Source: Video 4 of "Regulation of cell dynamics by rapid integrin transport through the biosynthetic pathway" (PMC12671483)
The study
The authors use the RUSH system (retention using selective hooks) to follow newly made integrin α5, a subunit of the fibronectin receptor α5β1, and test how its traffic depends on the matrix under the cell. The integrin carries a streptavidin-binding peptide and EGFP on its extracellular end (RUSH-α5). It is co-expressed with a hook, streptavidin fused to the ER-retrieval signal KDEL, designed to hold it in the endoplasmic reticulum until added biotin displaces the hook.

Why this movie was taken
It is part of the basic description of the RUSH-α5 tool. It shows a U2OS (human osteosarcoma) cell expressing RUSH-α5, plated on fibronectin (10 µg/ml). Biotin was added after the 0 min frame was acquired. Single panel, live spinning-disk confocal, one channel (EGFP of RUSH-α5), shown in grayscale that appears inverted (darker = more signal). One frame per minute; printed clock 0.0 to 45.0 min. Scale bar 20 µm.

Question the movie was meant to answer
Where in the cell is RUSH-α5 before biotin is added, and does its distribution change afterwards, how and when?

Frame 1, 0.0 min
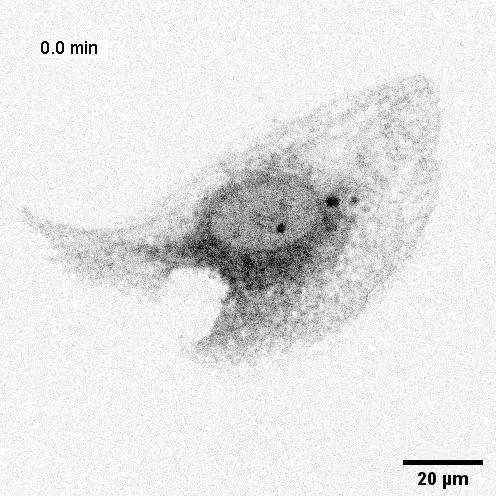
Before biotin, the cell is holding its new integrin α5 in the endoplasmic reticulum. RUSH-α5 signal is densest around the nucleus, where ER sheets usually crowd, and thins into a mottled, lace-like network that reaches the broad front and the narrow tail. I see no compact Golgi ribbon, no sharp surface outline and no streaks resembling adhesions, so little α5 seems to have escaped, although a faint surface pool could be lost in the noise. The weaker signal over the nucleus probably comes from ER above and below it.

Normally, α5 pairs with β1 in the ER, leaves in COPII carriers, matures its glycans in the Golgi and travels to the plasma membrane, where α5β1 binds fibronectin and links it to actin. Here, streptavidin-KDEL grips the peptide on α5's luminal end, which will face outward at the surface. Biotin, added after this frame, should occupy streptavidin and free α5 as a nearly synchronous wave, testing whether and when it leaves and where it goes.

A few intense spots, two beside the nucleus and one over it, do not fit plain ER. They could be aggregates, lysosomes or a little leaked cargo; whether they respond to biotin will help tell.

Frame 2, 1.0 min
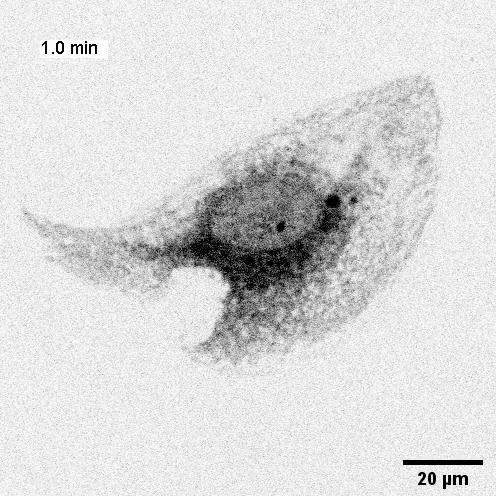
One minute into biotin, α5 still occupies the ER: the same perinuclear sheets and lace-like periphery carry the signal, and the cell has gained neither a compact Golgi ribbon nor a surface outline. Biotin probably has begun crossing the plasma and ER membranes and displacing α5 from streptavidin, but this unbinding would be invisible here, because freed α5 stays in the same lumen-facing membrane until COPII exit sites collect it. In other RUSH cargoes, Golgi arrival usually takes several minutes or more.

The perinuclear ER looks stronger and grainier, including a patch at the nuclear edge below the large spot. One minute is too short for new synthesis to explain this, and the nuclear region and empty background also darken, so a focus or intensity shift around biotin addition is likely. Early gathering at exit sites remains possible, but unproven.

The three intense spots stay in place, so they show no clear response to biotin yet.

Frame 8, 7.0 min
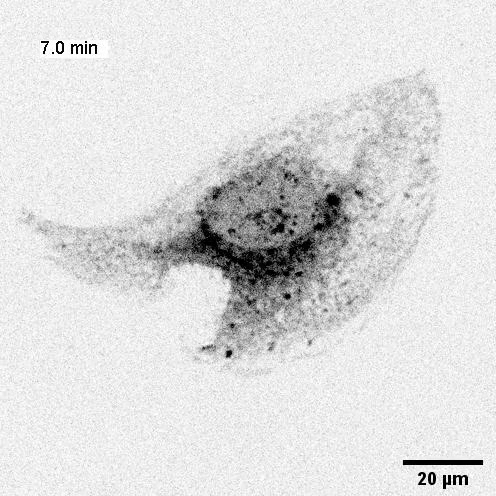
The cell has begun moving α5 out of the diffuse ER pool. Through 3 min the ER pattern holds; faint puncta emerge at about 4 min, are clear at 5 min, and multiply and intensify by 7 min, around and over the nucleus and out toward the cell edge. Meanwhile the perinuclear sheets weaken and become clumpy along the nuclear rim. This delay fits biotin first freeing α5, then COPII exit sites concentrating it into ER-Golgi intermediates. The late onset weakens the idea that the graininess at 1 min was exit-site gathering.

Spots clustering around the old one over the nucleus, and the thickening band at the rim, may be Golgi elements starting to fill, but no single compact ribbon has formed. A faint line along the lower margin roughly doubles between 1 and 6 min, before any obvious Golgi filling. It could be early α5 at the surface or simply a thin edge settling into focus; without a surface or Golgi marker this stays open. Bright puncta near the rear edge are probably peripheral exit sites or carriers.

Much α5 remains in the ER. The largest original spot persists, favouring a pre-existing aggregate or lysosome, while the smaller one beside it is no longer distinct by 7 min.

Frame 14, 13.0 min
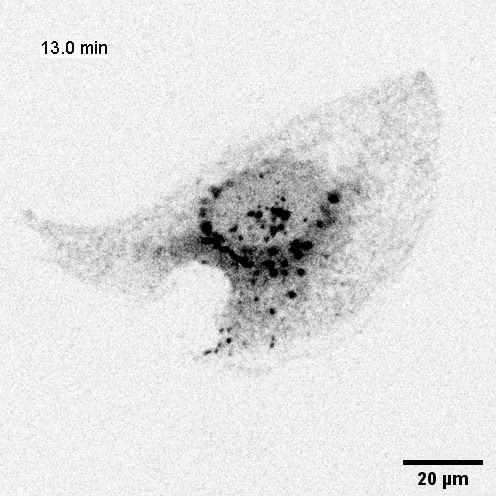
The cell is gathering α5 from the ER into what is probably the Golgi. Between 7 and 10 min the perinuclear ER stays strong while clumps grow within it, and from about 11 min the clumps fuse or fill into bold elements. Through 12 min the ER-like haze holds nearly steady around them, so these elements fill faster than the ER visibly empties. The sheets, the lace-like periphery and the fine puncta toward the front all fade together in the single minute to 13 min, as the whole image dims and blurs. That is probably a focus shift rather than a burst of export.

The elements form a broken arc along the nuclear rim, with a cluster over the nucleus that has grown around the original spot there, perhaps an extended ribbon cut by the optical plane. A larger body has also formed below the nucleus from a punctum first bright at 7 min, so it is filled by released α5 rather than left over from before biotin.

At the rear corner, puncta persist and multiply into a short string. This weakens my exit-site reading: they may be carriers or α5 delivered near adhesions, though some preceded obvious Golgi filling. No continuous surface outline has appeared, so bulk delivery is not evident.

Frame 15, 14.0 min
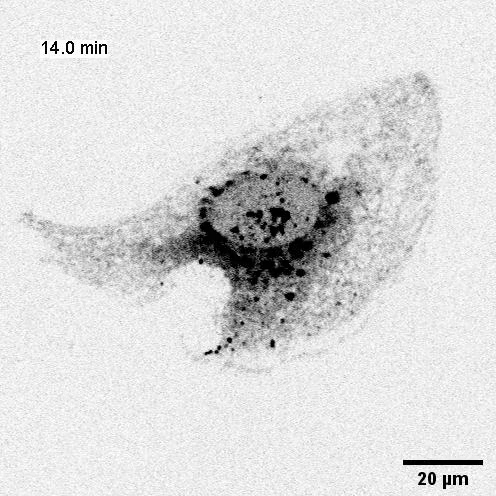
The cell still holds a substantial share of its α5 in the ER while the probable Golgi elements go on carrying cargo. The perinuclear sheets and the mottled network toward the front and tail are strong again after the dim 13 min frame, and the nuclear rim is crisp all round. One minute is too short for that much α5 to return to or be remade in the ER, which confirms that the dimming was optical and that ER emptying is only partial.

The Golgi-like elements keep their places along the rim and over the nucleus, which supports real compartments being filled, but their apparent merging below the nucleus cannot be separated from the sharper ER around them.

The rear-corner string also stays put, favouring docked carriers or a fixed site over carriers passing through. Small puncta now show along the concave edge and toward the front, possibly exit sites or carriers. The faint line at the lower margin has been there since the first minutes, so by itself it is not evidence of delivery through the Golgi.

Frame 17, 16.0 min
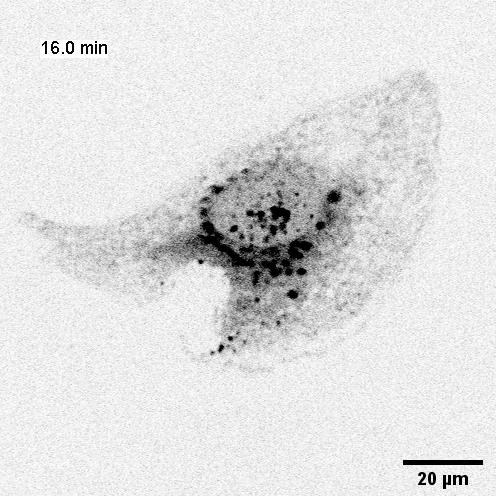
The cell keeps its α5 concentrated in the probable Golgi, whose elements hold their positions, while the ER changes little. At 15 min the perinuclear ER is only slightly weaker. At 16 min the ER-like signal, fine puncta and far nuclear rim drop together, repeating the whole-cell dip at 13 min that reversed within a minute, so focus is the likeliest cause and I do not read it as ER emptying. With the surrounding haze reduced, a nearly continuous strip stands out along the nuclear rim facing the concavity, with separate blobs beside it and over the nucleus. This supports an extended, fragmented-looking Golgi, although a strip of dense ER could contribute.

Near the lower edge, an elongated punctum appears as two spots at 15 min and is gone at 16 min, consistent with mobile carriers, fusion or loss of focus. The rear-corner string also loses puncta at its tip, which weakens my fixed-site reading. The faint lower-margin line persists without strengthening, so substantial surface delivery is still not evident.

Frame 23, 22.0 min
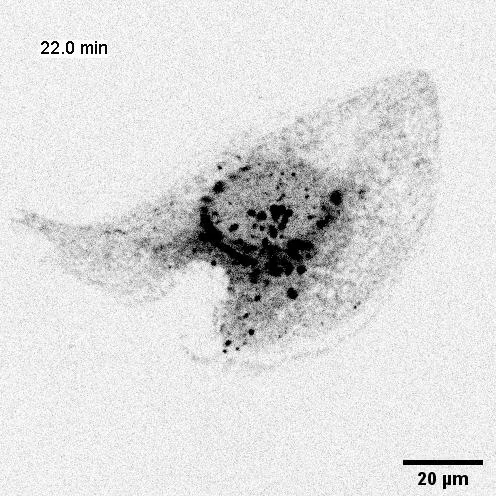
The cell goes on loading α5 into the probable Golgi faster than α5 leaves it. The strip along the nuclear rim thickens and creeps up the tail-facing side, while separate blobs below the nucleus fill in and, from about 19 min, form an almost continuous mass. Because the elements strengthen progressively in place, continued cargo arrival explains this better than focus alone, although neighbouring stacks may also be drawing together. The ER-like haze below the nucleus and toward the front and tail slips only slowly, by roughly 10-20% from its level at 15 min, so export is still incomplete.

The rear-corner puncta rearrange from minute to minute, and by 22 min several lie inward from the corner in a loose trail. This favours mobile carriers over a fixed adhesion site, but post-Golgi, endosomal and pre-Golgi carriers look alike here, and their direction is not resolved at one frame per minute. An elongated, carrier-like streak also shows in the tail at 22 min.

The lower-margin line is slightly easier to follow, possibly a little surface α5, yet no strong outline or adhesion-like streaks appear. Of the original spots, only the large one beside the nucleus persists as a separate, seemingly unresponsive body; the one over the nucleus is now part of a filling cluster. The large body below the nucleus formed only after biotin.

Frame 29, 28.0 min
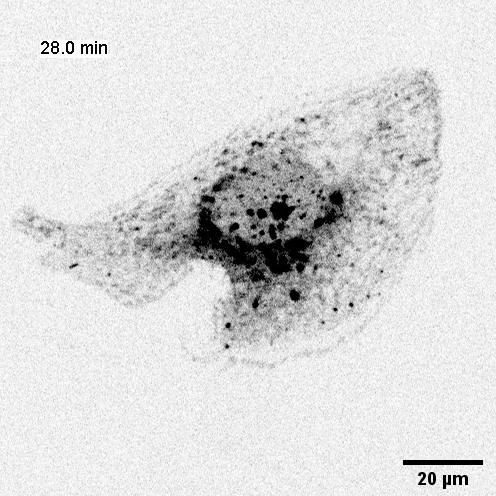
The cell now seems to be sending α5 outward from the probable Golgi while still holding a large load there. Through 24 min, small puncta appear in the tail and periphery; they dim with the whole cell at 25 min, probably through focus, then are more numerous from 26 to 28 min. From one minute to the next, fewer than half of these small structures hold their place from 25 to 28 min, as expected if many are moving carriers. Rods about 2 µm long lie in the tail at 23 min and near its lower edge at 26 and 28 min, in a different place each time. Post-Golgi carriers on microtubules fit best, though late ER-derived carriers or endosomes would look similar.

By 28 min, short aligned streaks show in the front, along the upper side and where the tail joins the cell body, and the front margin is better defined. This is the first good hint of α5 at the surface, perhaps in matrix adhesions, but a focal plane nearer the substrate could also reveal it; persistence will help decide.

The rear-corner group dwindles to two puncta that hold position from 26 to 28 min, while other puncta near the lower edge come and go. The juxtanuclear mass stays intense, so any export has not visibly emptied it.

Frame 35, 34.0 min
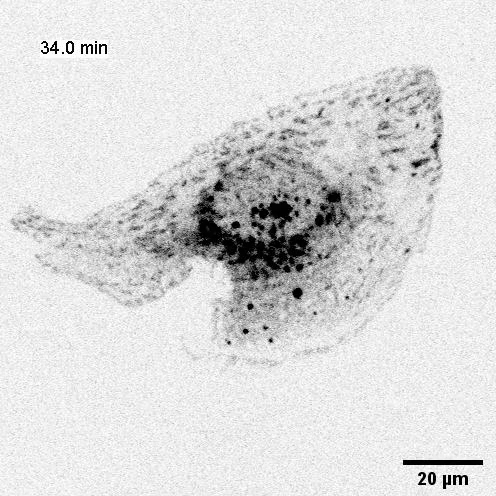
The cell is now very probably placing new α5 at its surface, in matrix adhesions. The short aligned streaks hinted at by 28 min dim at 31 min, probably with focus, then return stronger from 32 to 34 min, filling the tail, upper side and front. Bold patches build at the front margin from about 29 min. From 31 min about two thirds of these small structures keep their place from one minute to the next, so stable sites are taking over from the mostly shifting structures before 28 min. Their persistence and alignment fit α5β1 binding fibronectin and coupling to actin, with marginal patches resembling focal adhesions and inner streaks resembling fibrillar ones. A plane nearer the substrate may add contrast, since streaks now also cross the upper nuclear region, and there is no adhesion marker.

The probable Golgi stays heavily loaded, but from 31 min its mass resolves into rounded elements, one with a paler centre. Cargo leaving is plausible; focus is an alternative. The haze below the nucleus is now clearly weaker than at 22 min, as slow ER emptying would produce, although bleaching may contribute. Scattered puncta near the rear still shift between minutes, like carriers or endosomes, while the one large original spot beside the nucleus persists.

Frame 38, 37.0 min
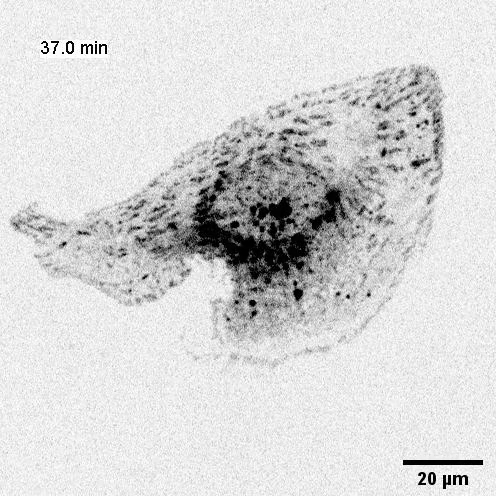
The cell keeps adding α5 to its adhesive surface while the probable Golgi stays loaded. The aligned streaks in the tail, upper side and front persist from minute to minute and grow sharper and denser by 37 min, and signal now lines more of the front margin instead of sitting mainly in a few bold patches. This strengthens the adhesion reading: surface α5β1 is probably being captured by fibronectin and held in place through actin. The lower margin is also easier to trace, so delivery probably extends beyond the adhesion-rich front, although a plane nearer the substrate could sharpen both.

The juxtanuclear elements blur together again and the paler-centred one looks filled by 36 to 37 min, so I no longer take that pale centre as a sign of cargo leaving.

Puncta below the nucleus rearrange every minute, and a short trail between the Golgi and the front appears only at 36 min. Mobile carriers fit, but secretory and endosomal ones remain indistinguishable.

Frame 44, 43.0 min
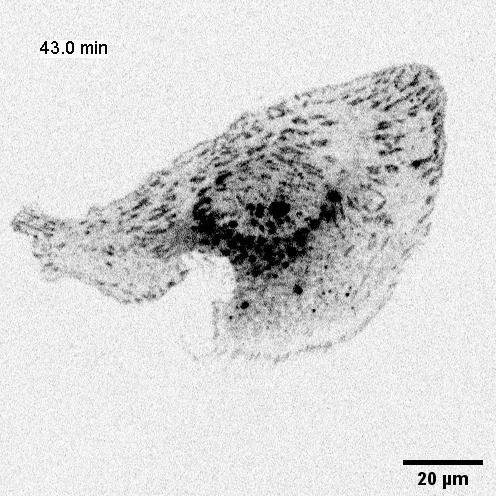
The cell is adding α5 to an established set of matrix adhesions while its probable Golgi stays loaded. The streaks along the upper side and front keep their places and become bolder by 41 to 43 min, and more short, aligned streaks show across the nuclear region. These are probably fibrillar adhesions beneath the nucleus, where actin pulls fibronectin-bound α5β1 inward, although a lower focal plane could also expose them. Fainter streaks appear toward the lower front, while the margin there barely strengthens, so α5 is accumulating mainly where matrix holds it.

Carriers remain active. A rod-like one appears beside the nucleus's front edge at 40 min, a shorter one lies farther toward the front at 41 min, and neither is evident at 42 min. Outward transport fits, but identity and fusion are unproven. Below the nucleus, two bodies that were apart at 37 min touch at 38 min and are a single body from 39 min. This looks like docking or fusion of endosomes or carriers, though overlap along the optical axis is possible. Small round puncta among the front adhesions also thin out.

The juxtanuclear elements rearrange without clearly emptying; the display is too saturated there to reveal modest loss. The joined body and the larger one nearer the nucleus persist, unlike the short-lived carriers.

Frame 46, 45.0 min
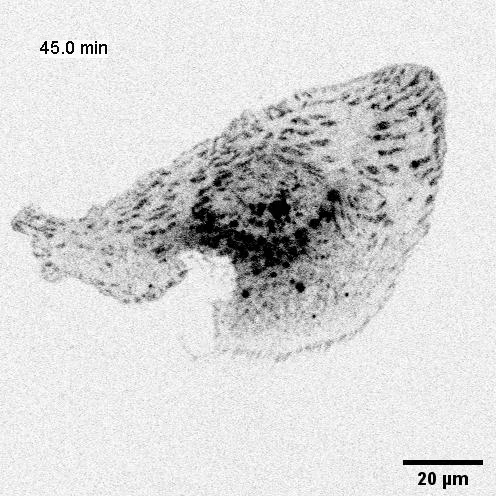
The cell ends the movie with α5 in two main places: a still heavily loaded probable Golgi and a dense field of matrix adhesions. The adhesion-like streaks keep their positions, and several behind the front margin look longer and more continuous by 45 min. This fits more α5β1 joining fibronectin-bound adhesions as actor proteins draw them inward through actin, although slight focus changes could contribute. Fine streaks also fan from the nucleus's front edge and hold their places from 43 to 45 min, so they are more likely fibrillar adhesions than tubular carriers leaving the Golgi.

One larger body below the nucleus moves about 2.7 µm toward it between 43 and 44 min, then stays there. It is therefore not fixed to the substrate, favouring an endosome or lysosome moving along microtubules. Nearby small puncta become fewer, and one in the tail appears only at 44 min.

Overall, α5 starts ER-like, forms puncta from about 4-5 min, builds up in the probable Golgi from about 8-10 min, and reaches probable adhesions from about 28 min. The haze below the nucleus has fallen to about half its early level, consistent with slow ER emptying plus some bleaching. Transport remains incomplete at 45 min, since the probable Golgi is still full, and identifying these compartments would need markers.

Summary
Streptavidin-KDEL holds RUSH-α5 in the ER through its luminal peptide. Biotin frees it for export, and once at the surface α5β1 can bind fibronectin and couple to actin. At 0 min the cell keeps most α5 in perinuclear sheets and a lace-like peripheral network, apart from a few pre-existing bright bodies. The ER pattern persists through 3 min. Puncta emerge at 4-5 min, probably exit sites and ER-Golgi intermediates, and multiply by 7 min. From about 8-10 min α5 builds up in juxtanuclear elements, probably Golgi, which form a bold arc by 13 min and a nearly continuous mass by 22 min. Shifting puncta and 2 µm rods, probably carriers, spread through the periphery at 23-28 min. Short aligned streaks appear by about 28 min, hold their places from 31 min, and become denser and bolder by 45 min, as expected if surface α5 is captured in focal and fibrillar adhesions. The ER-like haze below the nucleus falls slowly to about half by 45 min, partly perhaps by bleaching. Once filled, the probable Golgi stays loaded, so α5 reaches the surface while much remains inside. Whole-cell focus dips, clearest at 13, 16 and 25 min, make minute-to-minute losses unreliable.

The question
Before biotin, RUSH-α5 is mainly in an ER-like pattern, with no evident Golgi or adhesion signal (0 min). In a companion movie of another cell with an ER marker, RUSH-α5 closely follows that marker before biotin, which supports this reading. After biotin it redistributes: puncta from 4-5 min, probable Golgi from about 8-10 min (13 and 22 min frames), and adhesion-like streaks from about 28 min (34 and 45 min frames). The movie answers clearly that the distribution changes, and in what order. It answers only partly which compartments are involved, because this cell has no ER, Golgi, surface or adhesion marker. Earlier, weak surface delivery could be hidden by ER signal or focal plane, and without a no-biotin control, biotin dependence is inferred from timing. This is one cell.

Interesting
1. α5 fills streaks along the upper side, front corner and tail, but far fewer at the lower front, whose margin stays faint. Delivery may be local, or α5 may arrive broadly and be captured where adhesions exist. The unevenness is clear; its cause is open. In a companion TIRF movie, pH-sensitive α5, expected to report mainly surface protein, fills similar streaks; adding a paxillin or tensin marker to that assay would map fusion against capture.

2. Some signal reaches the periphery early. Puncta near the rear corner are bright by 7 min, before obvious Golgi filling, and a faint line along the lower margin roughly doubles between 1 and 6 min. These could be peripheral exit sites and an edge coming into focus, or α5 reaching the periphery without crossing the Golgi. Confidence in a bypass is low. Sec31 and Golgi markers, surface anti-GFP labelling and Golgi blockade would test it.

3. The Golgi-like elements are scattered, partly over the nucleus, and stay loaded at 45 min. Golgi exit may be slow, or the ER may keep refilling them; a shortage of β1, which α5 normally meets in the ER, should slow ER export rather than Golgi exit. Confidence is moderate in the loading, low in the cause. GM130/TGN46 imaging, Endo H assays and β1 co-expression would help.

